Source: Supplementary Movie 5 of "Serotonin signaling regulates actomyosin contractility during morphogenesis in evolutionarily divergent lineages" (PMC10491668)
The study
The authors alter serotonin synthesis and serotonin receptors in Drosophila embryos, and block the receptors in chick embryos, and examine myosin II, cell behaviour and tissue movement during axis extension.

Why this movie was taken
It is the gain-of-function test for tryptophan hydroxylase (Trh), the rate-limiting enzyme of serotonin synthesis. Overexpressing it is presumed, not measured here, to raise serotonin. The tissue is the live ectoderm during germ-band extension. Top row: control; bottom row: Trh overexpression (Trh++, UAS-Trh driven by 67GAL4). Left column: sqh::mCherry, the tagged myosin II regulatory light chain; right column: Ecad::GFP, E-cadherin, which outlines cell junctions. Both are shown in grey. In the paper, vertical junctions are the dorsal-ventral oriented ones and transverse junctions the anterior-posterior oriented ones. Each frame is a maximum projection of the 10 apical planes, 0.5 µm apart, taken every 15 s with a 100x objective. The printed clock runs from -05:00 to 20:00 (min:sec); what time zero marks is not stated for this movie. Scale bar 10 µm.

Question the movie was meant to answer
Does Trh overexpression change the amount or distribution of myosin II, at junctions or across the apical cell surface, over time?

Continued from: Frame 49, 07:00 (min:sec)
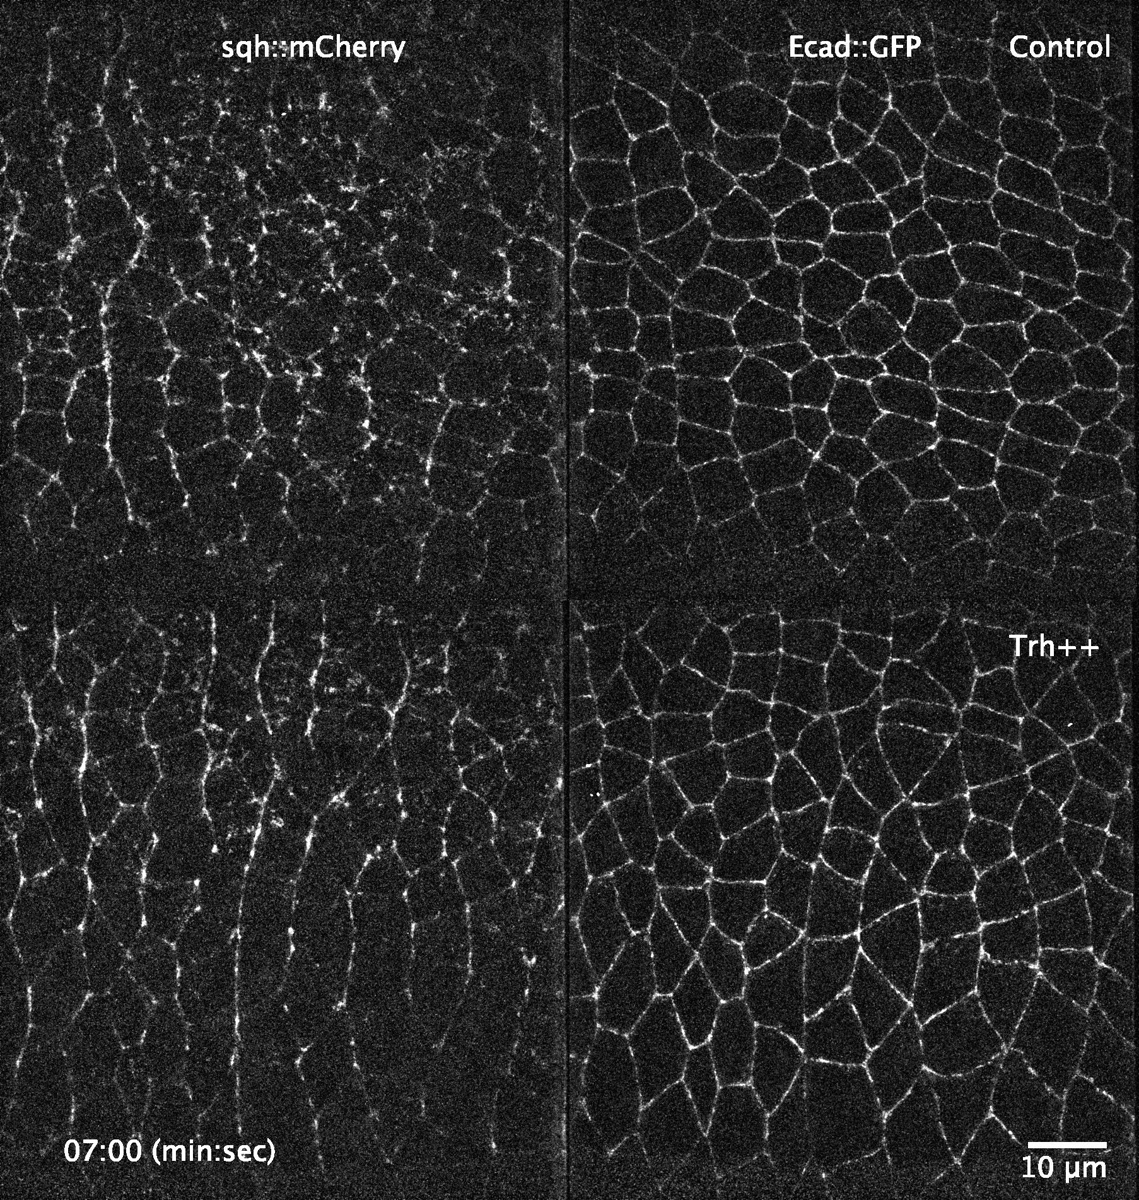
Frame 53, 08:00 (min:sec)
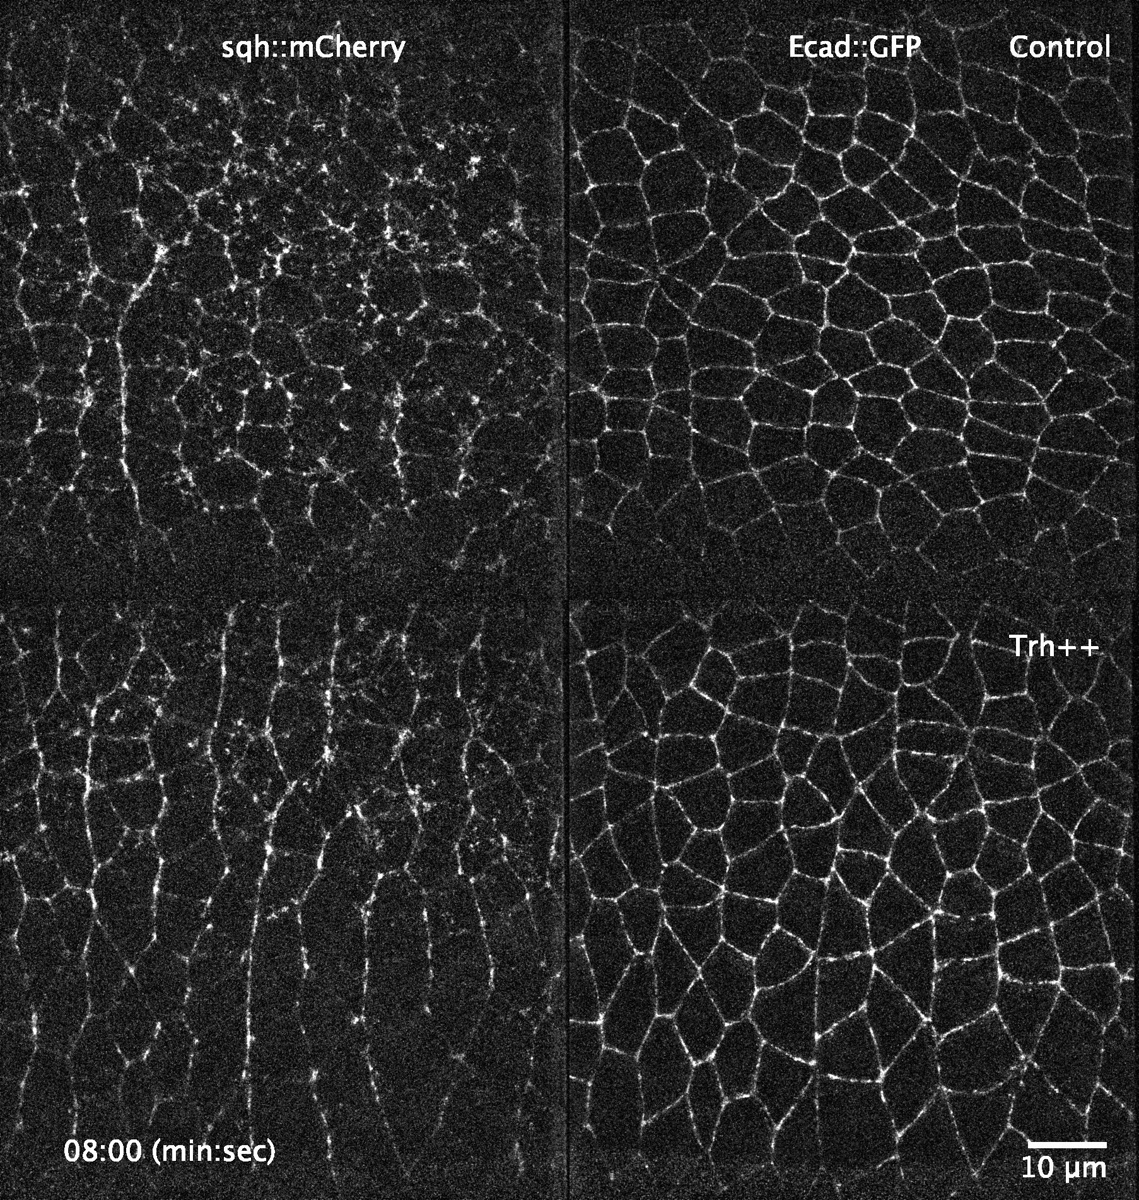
Both sheets are extending under an established myosin layout, the control at nearly 5% per minute and Trh++ at about 3%. The control's long cable survives, but its upper connection is remodelled. Myosin weakens on the junction that continued it dorsal-ventrally and strengthens on an oblique junction at the same vertex, so this cable probably depends on local recruitment by each junction rather than being one fixed filament bundle. Next to it, where myosin clumps, several E-cadherin junctions meet at a point like a rosette that has not opened. Medial clusters continue to reshuffle over neighbouring control cells.

In Trh++, the parallel cables persist with flickering segments. One four-cell meeting opens between about 07:30 and 08:00 into a short transverse junction, completing a neighbour exchange; the sqh::mCherry that marked the closing contact fades from it. So these cables coexist with productive rearrangement.

The rounder half of Trh++ shows a few more medial clusters and some myosin-bearing transverse rungs, so medial activation is not blocked there. It remains sparser than in the control and nearly absent from the stretched half, again arguing against a general rise in apical myosin.

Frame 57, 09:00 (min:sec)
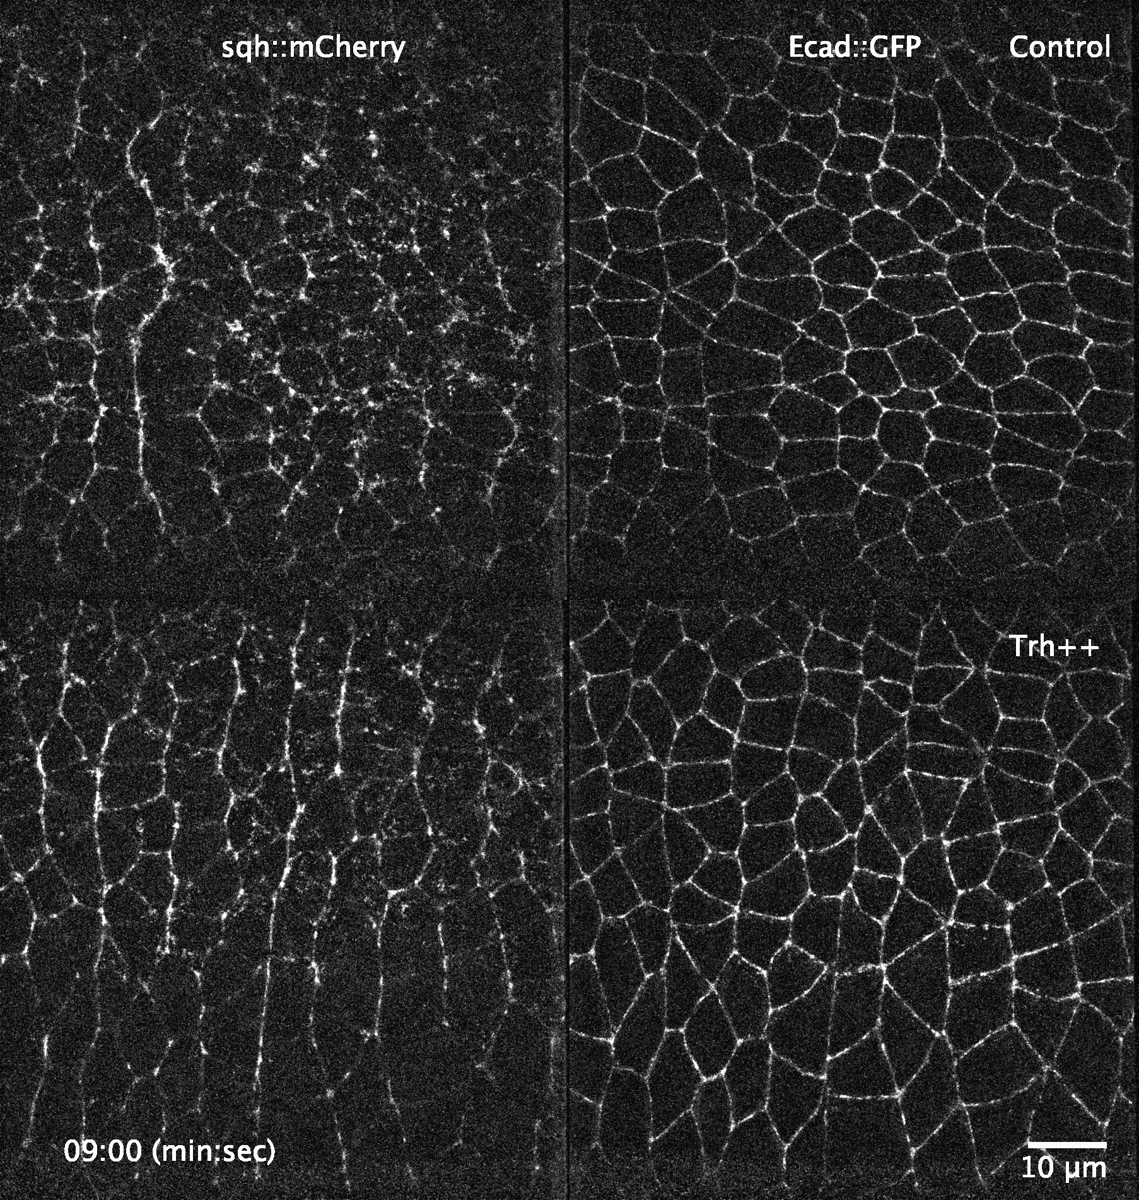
Both sheets are reinforcing vertical actomyosin cables, now in the control as well, as they go on extending. The control's long cable regains myosin on the dorsal-ventral junction beyond the bend, while the oblique branch fades. The earlier switch was therefore temporary, which fits junction-by-junction recruitment. In the next cell column, shorter myosin runs join into a second vertical line. This line passes through the point where several E-cadherin junctions converge, with myosin radiating onto them; the convergence behaves as a persistent rosette. Elsewhere among the control cells a closed vertical contact has been replaced by a transverse one by about 08:30, so exchange proceeds away from the cables too.

Over control cells, medial pulses continue: a loose ring of myosin condenses into a compact cluster within about 15 s, as expected of a contracting network.

In Trh++, several cables brighten and become more continuous in the rounder half, while its medial myosin stays at faint specks. The gain is again junctional. Several vertical contacts there close to points between 08:00 and 08:45. Because the control is now forming similar parallel lines, Trh++ may be enhancing a normal pattern, or be at a more advanced stage.

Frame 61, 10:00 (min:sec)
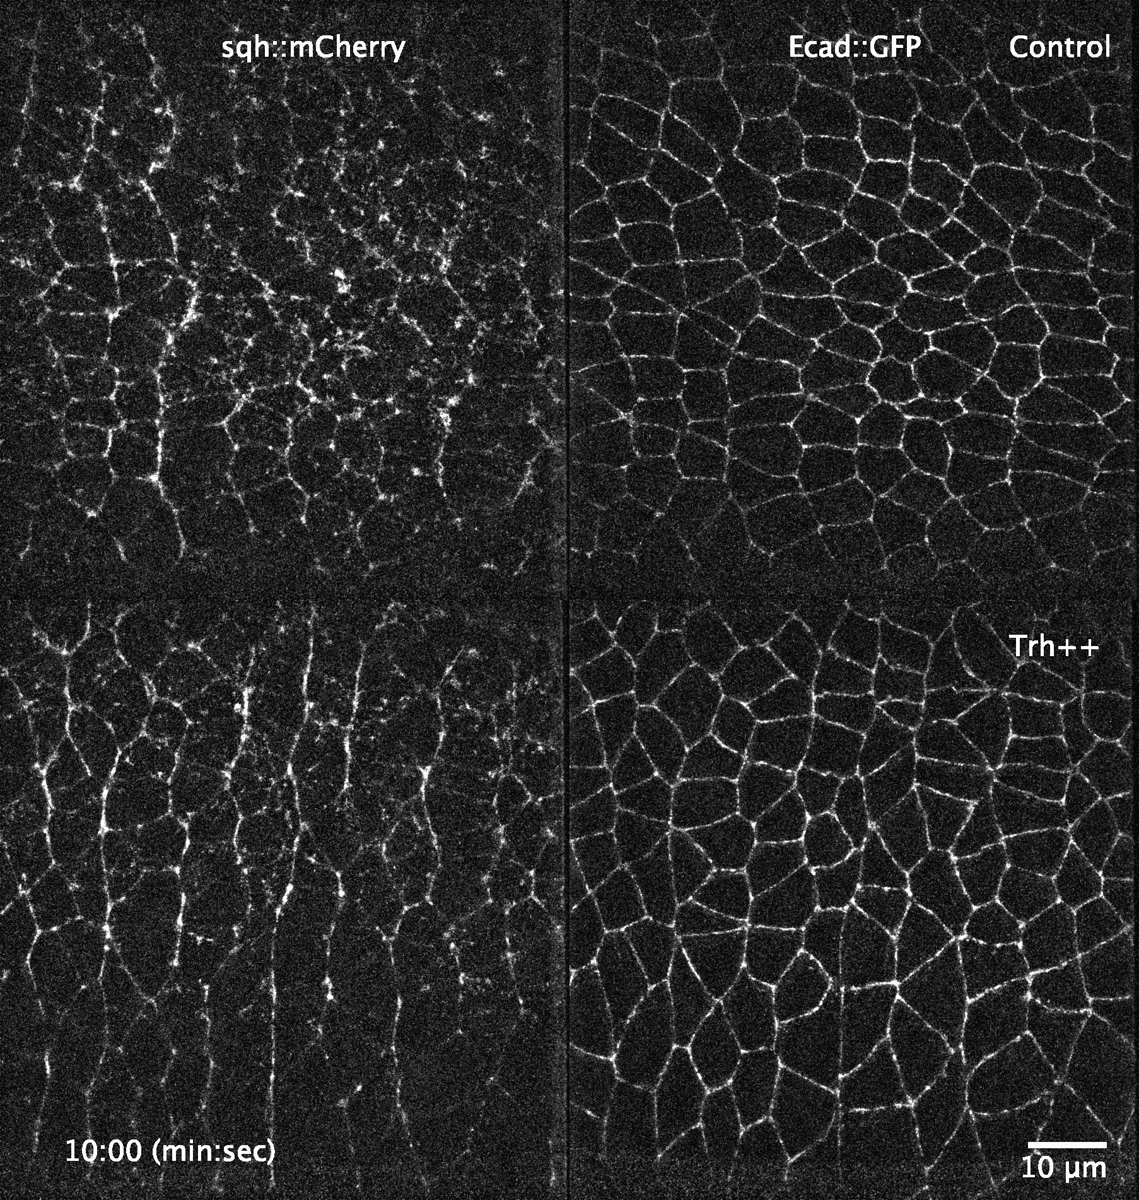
The control is extending its junctional myosin II pattern while its medial network keeps pulsing. Farther from the established cables, myosin patches join into a longer, irregular vertical line, while medial sqh::mCherry condenses over some cells and disperses over others. The two older lines persist through changing segment strength, but several transverse junctions beside them also carry myosin. The rosette on one line endures, whereas elsewhere exchanges run to completion: the first new control junction is now about 5 µm long and fully transverse, and another opens by about 09:30.

In Trh++, the parallel cables remain in register with their cells. A brief rise in medial specks around one central cable is gone by the end, whereas the cable itself lasts. In the stretched half, one such line follows a long, straight junction with comparatively weak E-cadherin, as expected if it is under tension, though straightness alone does not measure force.

Both tissues lengthen at about 2% per minute in this interval. Control cells have become clearly wider along the anterior-posterior axis, by about 1.5 to 1, while Trh++ cells stay near equal or slightly taller. The control therefore extends by cell elongation as well as exchange.

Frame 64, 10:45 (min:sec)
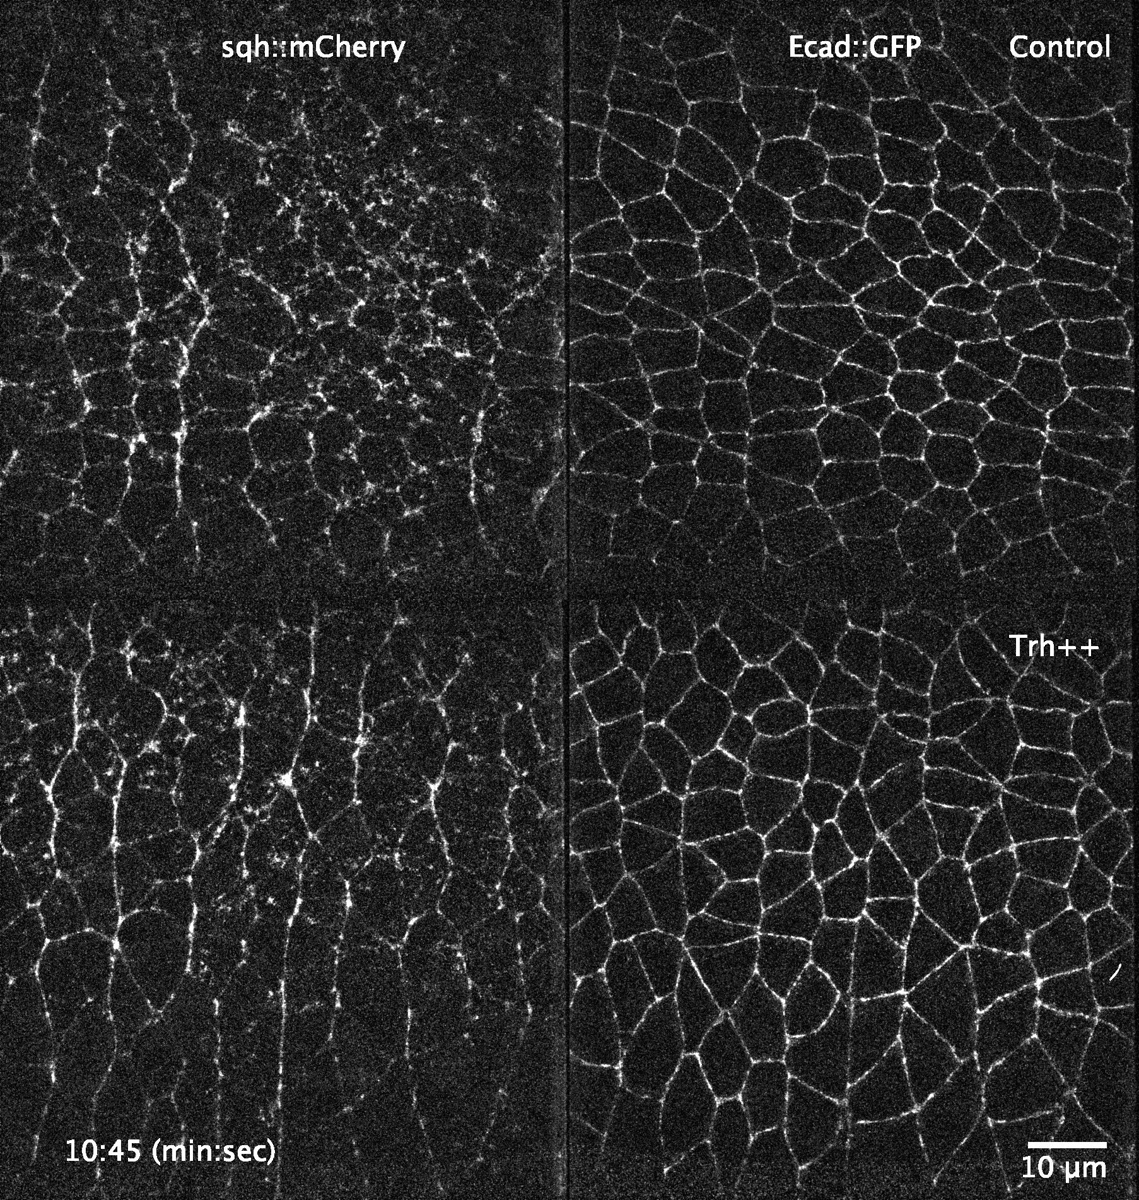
Trh++ cells in the rounder half are firing a fresh round of medial actomyosin pulses, so medial activation there is recurrent, and the lull at 10:00 was a pause. Within 15–30 s sqh::mCherry specks gather over cells beside the central cables. By 10:45 a compact, bright focus sits on one cable, at a point where E-cadherin junctions meet, while looser specks spread over cells just below it. This order fits medial myosin flowing into a junction, which in other work on this tissue helps shrink vertical junctions, but local recruitment at the vertex would look the same. The cables endure, and the stretched half stays nearly free of medial specks.

In the control, compact medial clusters disperse into a finer, wider meshwork, which still covers about twice as much apical surface as in Trh++. Its more distant vertical line becomes more continuous, while a strong oblique run persists elsewhere. Among the cells under this meshwork, another vertical contact closes by about 10:15, with myosin marking the point, so pulsing regions are rearranging as well as the cable-bearing ones. The control keeps lengthening at about 3% per minute, while Trh++ nearly pauses.

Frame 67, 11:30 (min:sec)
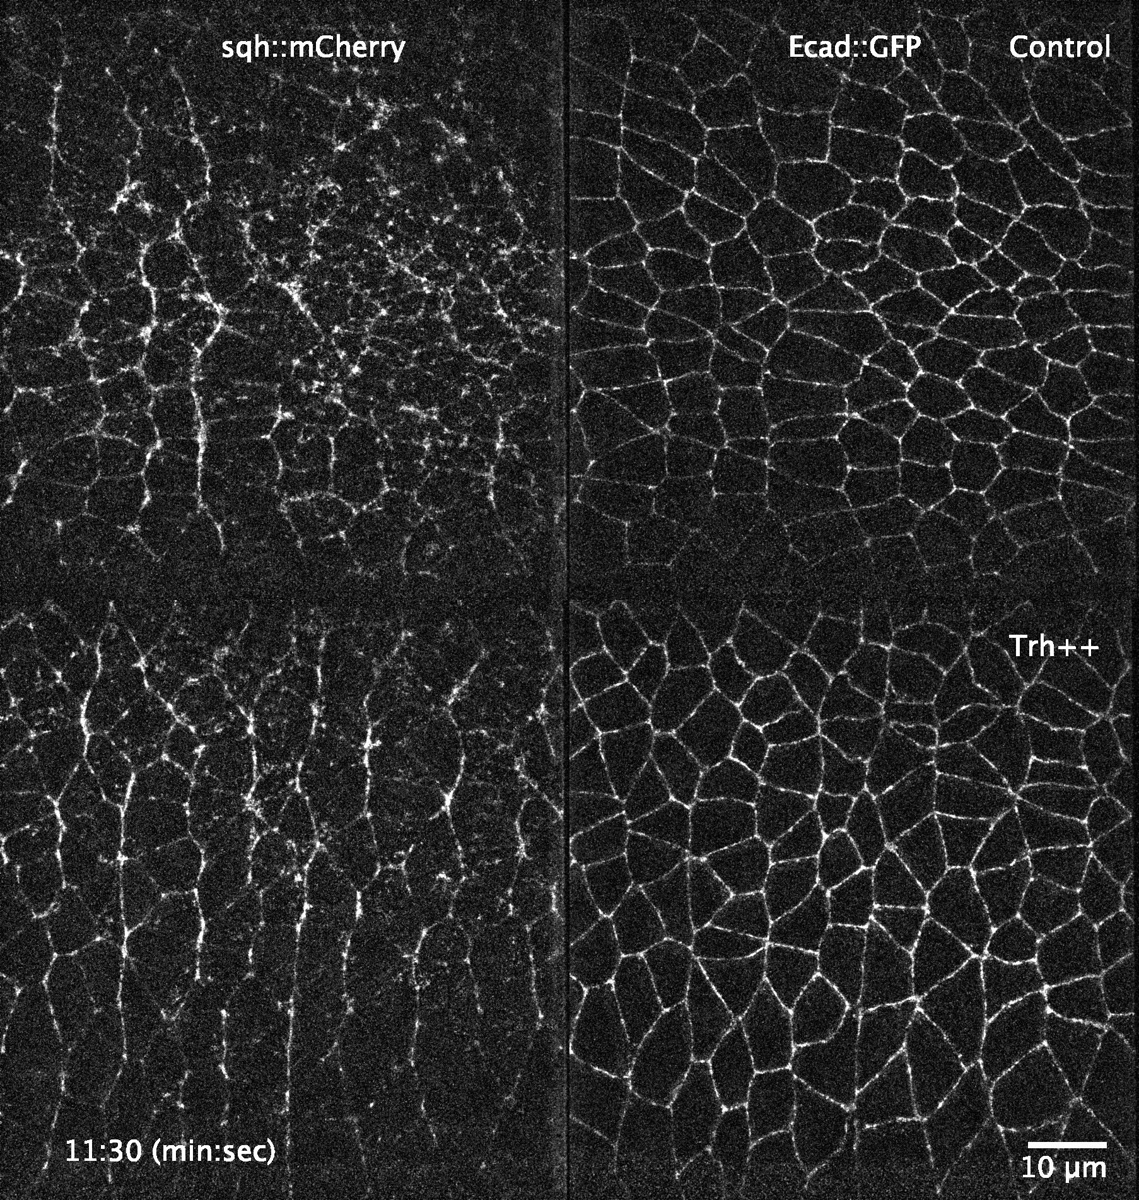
The pulse of medial myosin in Trh++ is subsiding while its junctional cables persist, so the two pools keep running on different timescales. The compact sqh::mCherry focus where junctions met survives to 11:00 but is largely gone by 11:15. Specks then gather around the neighbouring central cable and thin by 11:30. No obvious junction collapse accompanies the focus, so this pulse gives no direct evidence for a shrinkage step. Other Trh++ contacts that closed around 08:00 are now reopening as short transverse junctions, so exchange continues without a visible pulse at each step. Several vertical cables remain continuous, including one reaching into the stretched half, where medial specks are still rare.

In the control, the upper end of the shorter inner line curves to meet the long cable, so myosin now outlines the cell between them, with faint transverse rungs lower down. A medial cluster builds near that upper region, and the oblique run stays strong, but the distant vertical line weakens, so its recent gain was not durable. Several more control vertical contacts close to points around 11:15–11:30. Control junctional myosin can thus form cables but maintains them less uniformly.

